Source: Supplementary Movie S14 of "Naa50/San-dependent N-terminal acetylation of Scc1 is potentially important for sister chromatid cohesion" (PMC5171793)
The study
The authors use Drosophila wings, embryos and cultured S2 cells to ask what the N-terminal acetyltransferase Naa50/San does in dividing cells. One protein they examine is Scc1, a subunit of cohesin, the ring-shaped complex that holds sister chromatids together.

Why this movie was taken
It belongs to a set combining control or san RNAi with an empty plasmid, wild-type Scc1 or a mutant Scc1. This cell comes from a culture transfected with wild-type Scc1 (pHW plasmid) and treated with san RNAi for 96 hours. The cells stably express GFP-Histone H2B (DNA, green) and mCherry-α-tubulin (microtubules, red). Judging from the merge, the left panel is tubulin in grey, the middle is H2B in grey and the right is the merge. Frames are maximum projections of 5 planes 0.8 µm apart, one every 30 s; the printed clock (h:min:s) runs from 00:00:00 to 01:50:30. No scale bar is visible in the frames supplied.

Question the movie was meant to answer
How do the chromosomes and microtubules of a San-depleted cell behave over time when wild-type Scc1 has been added?

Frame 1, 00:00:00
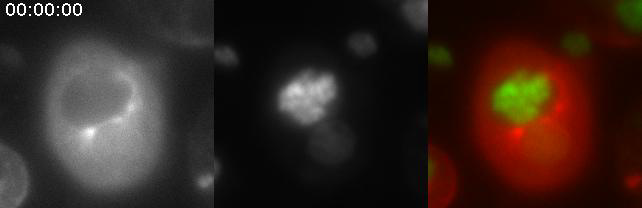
This S2 cell is in prophase, preparing to segregate its replicated chromosomes. Its H2B-labelled chromatin has condensed into coarse clumps, yet soluble tubulin is still kept out of the nucleus, which shows as a dark oval, so the nuclear envelope remains a working barrier. Tubulin is concentrated in at least two foci along one side of the nucleus, probably centrosomes gathering microtubules before they form spindle poles; a fainter tubulin band follows the nuclear edge between and beyond them.

Normally, cohesin rings, closed by Scc1, hold sister chromatids together, so that kinetochores pulled toward opposite poles come under tension and chromosomes align at the metaphase plate. At anaphase, separase cuts Scc1 and the sisters part. In other work, loss of San weakens this cohesion; sisters that separate early cannot hold a stable plate, and the spindle checkpoint tends to delay exit. The experiment asks whether added wild-type Scc1 lets a San-depleted cell align and divide. Neither San depletion nor Scc1 expression in this cell can be read from these markers.

Cohesion cannot be judged yet, since individual sisters are unresolved. The dim, round H2B body beside the nucleus does not exclude tubulin as the prophase nucleus does, so it is probably an out-of-focus neighbour or an inclusion rather than a second nucleus in this plane.

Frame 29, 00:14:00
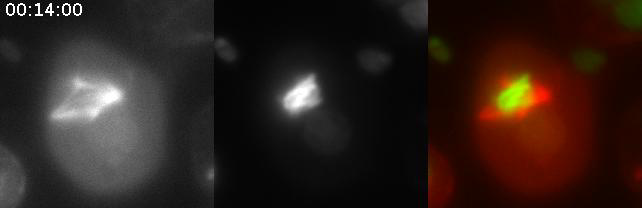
The cell has entered mitosis fully and built a spindle, but its chromosomes do not yet form a clean metaphase plate. Within the first 30 s tubulin floods the former nuclear space, so the envelope barrier opens almost at once, and by 2:30 three tubulin foci surround the chromosomes. Within two more minutes microtubules enclose the chromatin, then a thick bundle links two foci along one side of it. The chromosomes gather from separate clumps into a compact, streaked, oblique mass.

The spindle now has two strong ends plus at least one further corner, fitting a third pole not yet merged with the others. S2 cells often carry extra centrosomes and cluster them using motors, so this geometry cannot be blamed on San loss.

The streaks could be chromosome arms or separated sisters; H2B cannot tell, and no two masses are moving apart, so anaphase has not begun. The dim H2B body stays round and uncondensed while holding more tubulin than the cytoplasm beside it, so it is not an intact nucleus in this plane; an out-of-focus neighbour or an inclusion remain possible.

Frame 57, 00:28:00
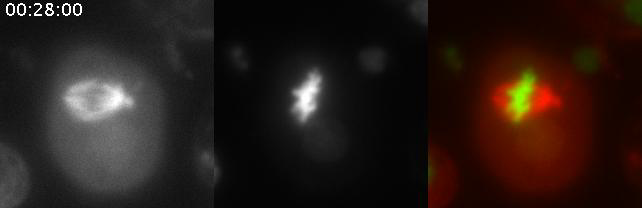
The cell has resolved its uneven spindle into a bipolar one and aligned its chromosomes on a metaphase plate. The extra corner draws in towards the blunter pole and is no longer distinct by 23:30, probably because motors clustered it with that pole, although it could also have moved out of view. Meanwhile the spindle axis swings, leaving the chromosomes across its middle.

Chromosome alignment trails slightly: at 16:30 a chromosome or arm projects towards the blunter pole, and by 21:00 it has joined the main mass. The mass then narrows and lengthens into a ragged plate, as expected when kinetochores pulled from both poles settle at the equator.

The plate holds as one mass to 28:00, without scattering or anaphase. That fits sisters still tethered well enough to balance opposing pulls, but one cell cannot show that Scc1 restored cohesion. About 27 minutes after the envelope became permeable, the wait for anaphase is not clearly abnormal; the checkpoint may still be active.

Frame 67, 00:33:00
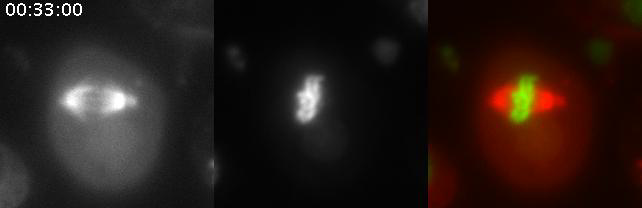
The cell has probably just begun anaphase, with its sister chromatids starting to part across the whole plate. Until 32:00 the chromosomes stay in one mass that becomes narrower and straighter. From 32:30 that mass widens slightly and shows lengthwise dark gaps, and by 33:00 a forked end, as though two sets of chromatids lay side by side. The tubulin had been drawing into two bright half-spindles with a fainter middle since about 30:00, so this polarisation builds up in late metaphase and does not itself time the split.

The likely cause is that the checkpoint was satisfied, freeing separase to cut Scc1. A twisting plate or a few early-separating sisters could look similar, so the two sets must move apart to confirm it.

Just beforehand, the blunter pole broadened at 29:00, then tightened by 31:30, so the spindle was well focused when the split appeared. About 32 minutes after the envelope opened, a near-synchronous split from an intact plate would argue against gross early loss of cohesion here, without proving that Scc1 rescued it.

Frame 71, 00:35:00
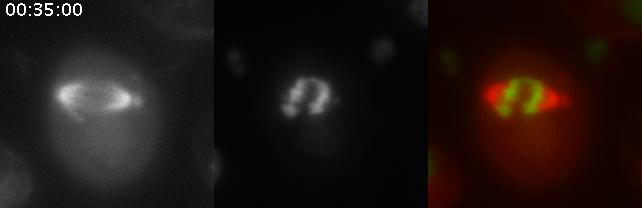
The cell is in anaphase: its sister chromatids are separating into two sets, which confirms the split suspected at 33:00. The gaps in the plate widen from 33:30, and by 34:30 a clear space lies between two roughly parallel H2B masses, each nearer its pole at 35:00. This near-synchronous parting fits separase having cut Scc1, and argues against chromatids having scattered beforehand.

Chromatin still bridges the two sets along one edge, forming an arch. These are probably trailing arms, which leave the equator last, but a lagging chromatid or residual linkage between sisters is possible; later frames should tell. A faint H2B speck also appears near the pole bearing a small tubulin knob, perhaps the tiny fourth chromosome ahead of its set.

Tubulin stays concentrated towards the poles as the spindle lengthens modestly, suggesting that pole separation is starting to add to poleward chromatid pulling. A strand from the opposite pole passes the outermost chromatin clump and reaches slightly beyond it into the cytoplasm, so it is more likely an astral bundle than a kinetochore fibre.

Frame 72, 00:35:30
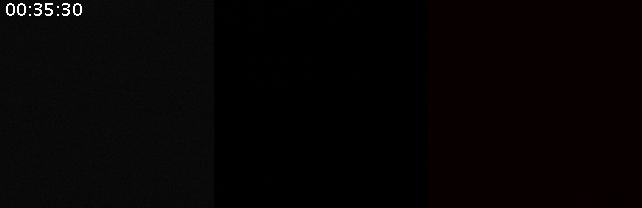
The cell is probably still in anaphase, but this time point records nothing of it. H2B and tubulin signals vanish together within 30 s, in the neighbouring cells as well as this one. No process in a single dividing cell would do that, and chromatin-bound H2B in particular is stable, so a missed exposure is far likelier than spindle collapse, protein loss or cell death.

The last usable evidence therefore remains 35:00, with two chromatid sets apart and chromatin still arching between them along one edge. Chromatids probably kept moving poleward during this gap, but neither that movement nor the fate of the arch can be read here. When signal returns, a cleared arch would favour trailing arms, whereas a persistent or stretched one would favour a lagging chromatid or residual linkage between sisters. This frame adds nothing on whether Scc1 helped the San-depleted cell.

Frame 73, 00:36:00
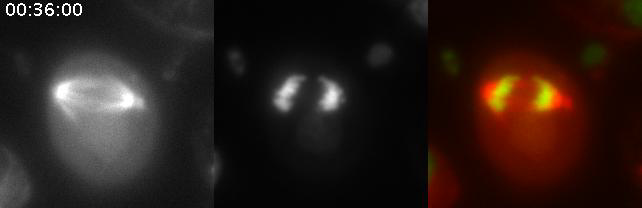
The cell carried its anaphase forward through the missed exposure: spindle, chromatids and neighbouring cells are all back, so the blank at 35:30 was a recording gap. The two chromatid sets now lie close to their poles with a clear space between them.

The chromatin arch has parted. In its place, each set keeps a short tail along the same edge, pointing back towards the equator. This favours trailing arms, drawn along behind kinetochores that lead the way, over a lagging chromatid or persistent linkage between sisters, although a strand too thin for H2B to show could remain.

Tubulin is brightest at the poles, beside the chromatids, consistent with shortened kinetochore fibres, while fainter bundles still span the gap, probably interpolar microtubules that can push the poles apart. No furrow is visible yet. Segregation looks orderly so far, but one cell cannot show that added Scc1 is the reason.

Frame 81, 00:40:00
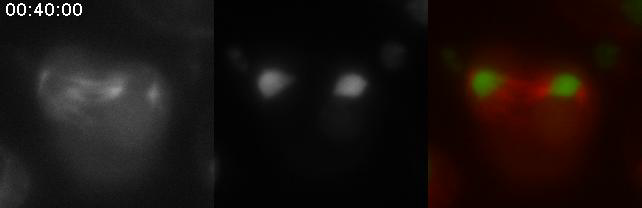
The cell has moved from pulling chromatids poleward to driving the whole spindle apart (anaphase B). The distance between the two H2B sets nearly doubles, and the poles separate by about the same amount, so most of this travel comes from spindle elongation, probably by motors sliding interpolar microtubules.

The bright tubulin beside the chromatids fades as kinetochore fibres are lost, leaving distinct bundles between the sets by 37:30. A fibre from one pole, probably astral, reaches into the cytoplasm and is still distinct at 39:30, although its link to the pole has become faint. By then tubulin is concentrated between the sets and only small foci remain at the poles, an early central spindle. The dimmer final image affects neighbours too, so it is not protein loss.

Both tails have been drawn in, leaving a short point on one set, and each set has become compact with no visible bridge, further favouring trailing arms. The cortex nearest the spindle flattens and perhaps dips between the sets from 39:30, possibly an early one-sided furrow; later frames must confirm it.

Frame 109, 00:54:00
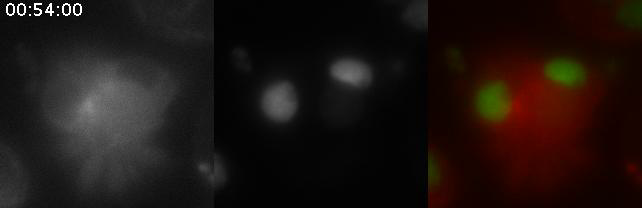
The cell has left mitosis and is rebuilding two nuclei, but whether it has divided its cytoplasm is uncertain. The sets keep moving apart until about 43:30, by nearly a fifth. The possible furrow seen at 39:30 proves real: by 44:30 a clear cleft on the side nearest the spindle separates two lobes, with compacted central-spindle microtubules below it. A matching furrow on the opposite outline is not visible.

By 47:00 the central bundles fade and the cleft shallows; by 49:30 it is no longer distinct, and the nuclei drift about a sixth closer by 54:00. This suggests furrow regression, heading for a binucleate cell. However, one lobe also grows dim and blurred, and the far side of the cell spreads into finger-like extensions from 47:00, so a daughter re-spreading or leaving focus could hide a completed boundary. As the bundles fade, a tubulin focus brightens where the central spindle ended beside one nucleus, and that nucleus is indented there by 51:30: possibly a central-spindle or midbody remnant, or a centrosome. The polar focus beside the other nucleus fades by about 49:00.

The last chromatin point is absorbed by 44:30, and both masses then enlarge and dim, consistent with decondensation. With no visible chromatin bridge, trapped DNA is an unlikely cause of any regression.

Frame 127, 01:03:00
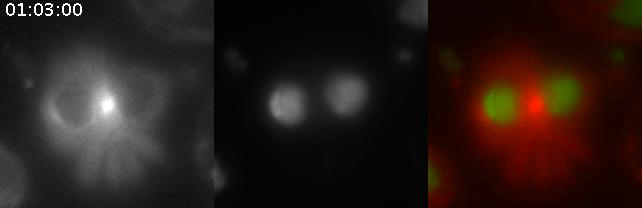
The cell is settling into interphase with two nuclei, and its tubulin organisation increasingly favours failed cytokinesis. Both nuclei round up, and the one that was flattened at 54:00 becomes nearly spherical. Tubulin is now excluded from each, with a bright rim around one by 1:03:00, so their envelopes have probably regained barrier function.

The nuclei draw together by roughly a quarter. The tubulin focus leaves the side of one nucleus, or a second replaces it: a faint focus lies nearer the other nucleus at 55:30, then brightens and ends between the nuclei. Around 57:00 its arms cradle the dim H2B body, which has slid in between the nuclei and is filled with tubulin, so that body behaves more like an inclusion inside this cell than a neighbour's nucleus; it fades by about 1:01. The mobile, radiating focus suggests an active centrosome, or clustered centrosomes, perhaps drawing the nuclei inward along microtubules. A midbody between re-spreading daughters remains possible. Part of the late brightening may be a focus shift.

No furrow or boundary is visible between the nuclei, but neither marker shows the membrane. The cause of any regression, including San loss, cannot be assigned here.

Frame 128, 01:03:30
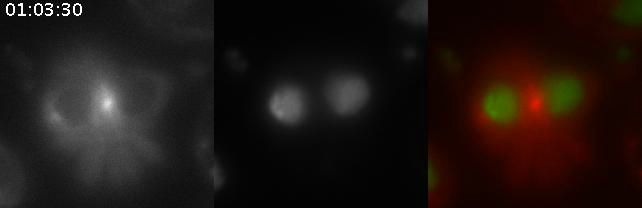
The cell stays as it was, in early interphase with two rounded nuclei and a tubulin focus between them. The tubulin signal drops within 30 s, but it drops in the surrounding cells too while H2B barely changes, so this is an imaging fluctuation in that channel, not microtubule loss. The brightness of the focus at 1:03:00 should therefore carry little weight as evidence that more microtubules had gathered there.

The layout is more informative. The focus keeps its place between the nuclei and still stands out from the cytoplasm, and both nuclei still exclude tubulin, so their barriers appear intact. This fits a centrosome still organising microtubules there, though a midbody remains possible. Tubulin at the far edge of one nucleus looks more like a spot than a rim, perhaps a second centrosome, but one dimmer frame cannot establish that. Nothing here settles whether cytokinesis failed.

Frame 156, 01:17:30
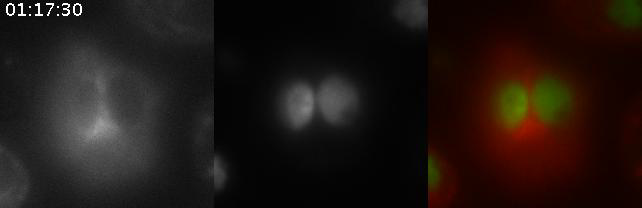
The cell is drawing its two nuclei together, which strengthens the case that they share one cytoplasm after failed cytokinesis. They keep their distance until about 1:09, then close steadily, so their centres lie more than a third closer by 1:17:30 and only a thin gap remains. Their facing sides flatten, as expected of two bodies pressed together.

The microtubule organisers move first. The spot at the outer edge of one nucleus is compact and distinct until 1:05, blurs into a patch by 1:06, and then sweeps across the face of that nucleus towards the central focus, arriving beside it at 1:08. Tubulin-rich and mobile, it is probably a centrosome crossing over or under the nucleus to join a second one. By 1:10:30 the pair has merged into an elongated bundle, which becomes an inverted Y wedged between and beside the nuclei. The nuclei close only after this union, so dynein on their envelopes probably pulls them along the shared array. A squeezed midbody beside a single centrosome remains possible.

Tubulin in the array weakens by 1:17:30, partly from spreading or defocus. H2B stays in two separate nuclei, without visible fusion.

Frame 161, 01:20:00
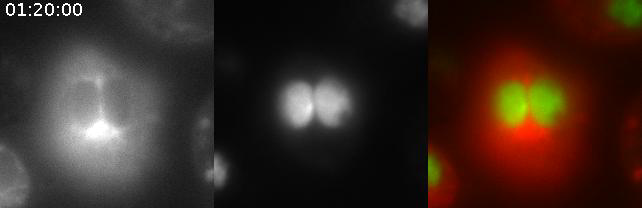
The cell has brought its two nuclei almost into contact, and the pull between them seems to be slowing because little gap is left. Their centres close by only about another tenth, yet H2B still shows a thin dark seam, so the nuclei abut without visible fusion. Their facing sides stay flattened.

The microtubule array keeps its inverted-Y layout: a broad focus sits in the notch beneath the nuclei, and a thin tubulin stem runs up the seam to a small second spot, with a faint arm curving over one nucleus. This fits centrosomal microtubules holding the nuclei together, and perhaps one centrosome at each end of the stem, though the upper spot may simply be where fibres converge. A midbody or boundary between pressed-together daughters is still not excluded.

Both signals dip at 1:19:00 and surge at 1:20:00 in neighbours too, so these swings are not biological. The weakening noted at 1:17:30 should likewise not be read as array disassembly.

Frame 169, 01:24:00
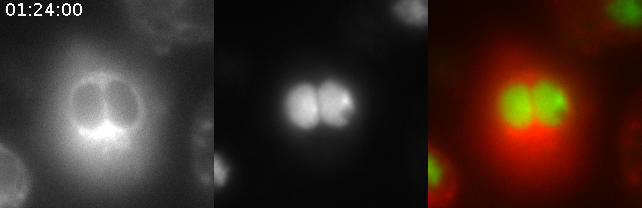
The cell has largely stopped bringing its nuclei closer and now holds them as a pressed pair, with tubulin wrapped around both. Their separation barely changes and the thin H2B-poor seam persists, so the nuclei have not visibly fused; one shifts slightly along the other, a small slide or tilt of the pair.

The array looks less like a stem between two spots. From about 1:22 the upper spot merges into a diffuse cap, tubulin rims outline both nuclei, and the focus in the notch broadens into a crescent beneath them. Microtubules probably now spread from that focus over the nuclear surfaces, but a focus shift could also sharpen the rims. Losing the distinct upper spot weakens the idea of a centrosome at each end of the stem.

One nucleus shows a bright H2B spot beside an H2B-poor notch, probably compact heterochromatin next to a nucleolus or an indentation. The common tubulin surround fits one shared cytoplasm, though without a membrane marker a boundary in the seam remains possible.

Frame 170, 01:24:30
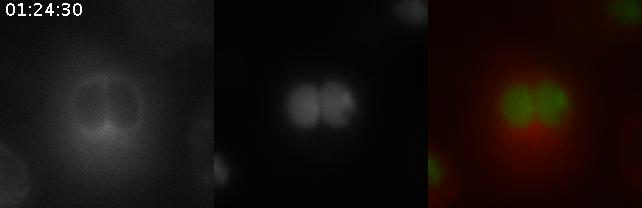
The cell keeps its two nuclei as a pressed pair, and nothing biological visibly changed in these 30 s. Tubulin and H2B both dim sharply, but the neighbouring cells dim with them, so this is an illumination or exposure dip rather than microtubule disassembly or histone loss.

The arrangement survives the dip. The H2B-poor seam still separates the nuclei, and the compact H2B spot and adjacent notch remain in the same nucleus, which supports a real nuclear feature over flicker. Both nuclei still exclude tubulin, so their envelopes appear to remain effective barriers.

Tubulin now peaks at a small point where the nuclei meet, with faint extensions beneath them and into the seam. The broad crescent described at 1:24:00 may therefore have been exaggerated by near-saturated signal over a narrower focus, probably centrosomal. Whether the nuclei share one cytoplasm remains unproven.

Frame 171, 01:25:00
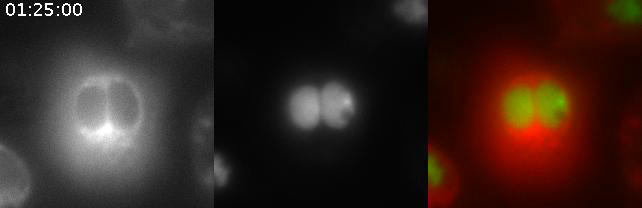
The cell still holds its two nuclei as a pressed pair, and no biological change is visible in these 30 s. Tubulin and H2B brighten together, in the neighbouring cells too, so the cell has not assembled microtubules or gained histone; the 1:24:30 dip was indeed an imaging fluctuation.

The restored signal does refine the array. Tubulin peaks in the notch where the nuclei meet, while shorter arms spread beneath both and end in a brighter patch under one, so the crescent I called possibly exaggerated at 1:24:30 seems to be partly real. A thin tubulin line runs from this peak up the seam to the diffuse cap, with rims around both nuclei. This fits microtubules from a probable centrosome cradling the pair, with a sliver of cytoplasm keeping the envelopes apart. That sliver could still hide a membrane between daughters, so failed cytokinesis remains likely but unproven.

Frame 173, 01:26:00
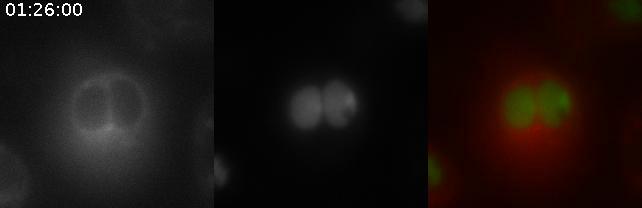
The cell keeps its two nuclei pressed together and shows no clear biological change over this minute. H2B first brightens while tubulin weakens, then both fall sharply. The neighbouring cells follow the same swings, so they report neither histone turnover nor microtubule disassembly.

The microtubule layout persists through these swings. Tubulin still peaks in the notch where the nuclei meet, with an arm running beneath one nucleus and a faint line up the seam, which strengthens the view that the crescent is partly real. Rims still outline both nuclei and their interiors remain tubulin-poor, as expected of intact envelopes surrounded by microtubules from a probable centrosome.

The nuclei neither close further nor spring apart, so the pair has probably reached a stable resting position, with envelope contact resisting any remaining inward pull. Persistent pairing fits a binucleate cell, but would also fit tightly abutting daughters.

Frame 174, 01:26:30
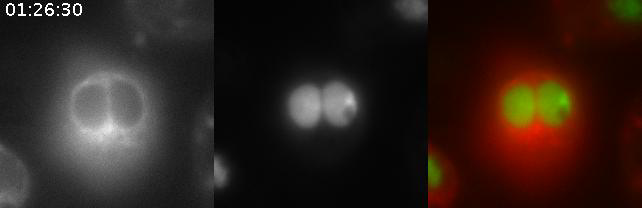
The cell still rests with its two nuclei pressed together, and it did not visibly change in these 30 s. Tubulin and H2B brighten together, as they do in the neighbouring cells, so the drop at 1:26:00 was an imaging fluctuation, with no sign of microtubule or histone loss.

The returned signal shows the same array: tubulin peaks in the notch beneath the nuclei, continues up the seam and joins the rim that outlines the pair. Its recovery in the same place supports a persistent microtubule scaffold, probably organised by a centrosome in the notch. Both nuclei remain tubulin-poor, and one keeps its compact H2B spot beside the H2B-poor notch, so that feature is stable chromatin organisation.

The seam appears as a single tubulin line. This fits cytoplasm shared between two envelopes, but two closely apposed daughter cortices could blur into the same line, so failed cytokinesis remains likely rather than shown.

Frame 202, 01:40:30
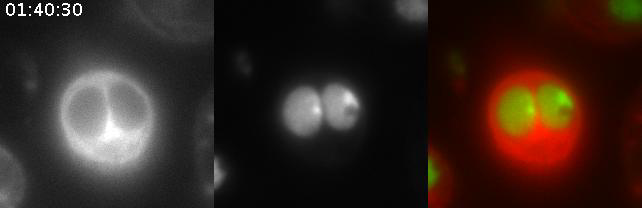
The cell now looks like a single binucleate cell, which makes failed cytokinesis the best reading. From about 1:31 its tubulin-filled cytoplasm gains a progressively sharper edge, and by 1:40:30 one smooth, round outline encloses both nuclei. Below the notch, tubulin is continuous from side to side, with no cleft or dark division, whereas abutting daughters would need a boundary running to the far cortex. A thin overlapping boundary is still possible without a membrane marker.

Tubulin brightens here more than in the neighbours, so the cell may be rounding and thickening, but H2B debris beside the cell returns to view over the same minutes, so a focus shift probably contributes to the sharper edge. The bright wedge in the notch and stem up the seam persist, consistent with a centrosomal array.

The nuclei no longer close in; one regains roughly a quarter in area while its partner hardly changes, and their centres move slightly apart. This returns it to near its size before the pair was pressed together, so re-expansion, tilt or refocusing is at least as likely as growth by nuclear import. That nucleus also shows a compact H2B spot facing the seam from about 1:36, probably heterochromatin rotating or coming into focus.

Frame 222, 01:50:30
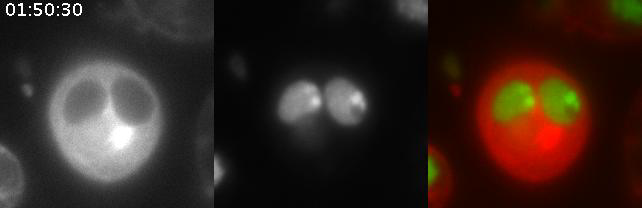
The cell ends the movie as an interphase cell with two nuclei in what looks like one cytoplasm, which further supports failed cytokinesis. Its round outline widens by up to a fifth while tubulin stays continuous below the nuclei. Real growth that large in 10 minutes is unlikely, so spreading or a focus shift probably contributes.

The tubulin focus leaves the notch from about 1:44 and becomes a compact spot under one nucleus by 1:47, while the stem in the seam fades and the nuclear centres move about a fifth apart. The centrosomal array probably no longer clamps the pair.

The other nucleus becomes bean-shaped from about 1:46, with a blurred H2B haze spreading beneath its indentation. Tubulin fills the haze to the cytoplasmic level but stays low in the sharp part of the nucleus. An out-of-focus body or a lobe tilted below the focal plane is therefore likeliest, and gross envelope rupture is unlikely, although a small local leak cannot be excluded. Its H2B spot now adjoins a darker area, as in its partner, probably heterochromatin beside a nucleolus.

Overall, this cell aligned and segregated its chromosomes in order, compatible with working cohesion, but it cannot show that Scc1 rescued it.

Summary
Chromosome segregation depends on cohesin holding sister chromatids together while spindle fibres pull them toward opposite poles; cutting Scc1 then releases them. This cell began in prophase, and tubulin flooded the nuclear space within 30 s. Its spindle first had at least one extra corner, but became bipolar by about 23:30, and the chromosomes formed a ragged plate that held to 32:00. The sisters began to part at about 32:30–33:00 and were clearly separating by 35:00. The blank at 35:30 is a missed exposure. By 36:00 the chromatin arch between the sets had parted, and by 40:00 spindle elongation had carried the sets farther apart. A one-sided furrow was clear at 44:30 but no longer distinct by 49:30. Two nuclei re-formed and excluded tubulin by 1:03:00. A tubulin spot, probably a centrosome, then crossed one nucleus to join the focus between them (1:05–1:08), and only afterwards did the nuclei close until they nearly touched, at about 1:20–1:27. By 1:50:30 both lay inside one smooth tubulin outline, so cytokinesis most likely failed.

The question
The movie answers this partly. It clearly shows the behaviour of this cell: chromosomes aligned on a bipolar spindle (23:30–32:00), parted almost synchronously about 32 minutes after the envelope became permeable (32:30–35:00), and reached both poles without a persistent visible bridge (36:00–40:00). They did not scatter before anaphase. In the companion San-depleted cell given empty plasmid (Movie S12), chromatids stay scattered along the spindle for all 47 minutes shown, and in the San-depleted cell given mutant Scc1 (Movie S16) chromosomes also lie scattered; the control-RNAi cell given wild-type Scc1 (Movie S13) aligns and enters anaphase as this one does. The contrast fits rescue by wild-type Scc1 but is one cell per condition, and neither San depletion nor Scc1 expression is visible, so it needs counts. Individual sisters are unresolved, so mild cohesion defects could be missed.

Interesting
1. The furrow apparently regressed after orderly segregation (44:30–49:30), leaving a probable binucleate cell, whereas the control-RNAi cells in Movies S11 and S13 end with daughters joined only by a narrow microtubule bridge. San loss, Scc1 overexpression, light damage or ordinary S2 failure could cause this. I am fairly confident of failure, but not of its cause. Test with a membrane or septin marker, and count binucleate cells across all RNAi and plasmid conditions, with and without imaging.

2. The nuclei drew together only after two tubulin foci joined between them (1:08), then eased apart as the focus moved away (from about 1:44). Dynein on the envelopes may pull nuclei toward a shared centrosome pair. The order of events is clear; the mechanism is a guess. Test with a centriole marker, dynein depletion and microtubule depolymerisation.

3. An apparent third spindle pole disappeared before the plate formed (14:00–23:30). Clustering of extra centrosomes would protect segregation, but the pole could have left view; I am moderately confident. Test with a centriole marker and Ncd (kinesin-14) depletion.

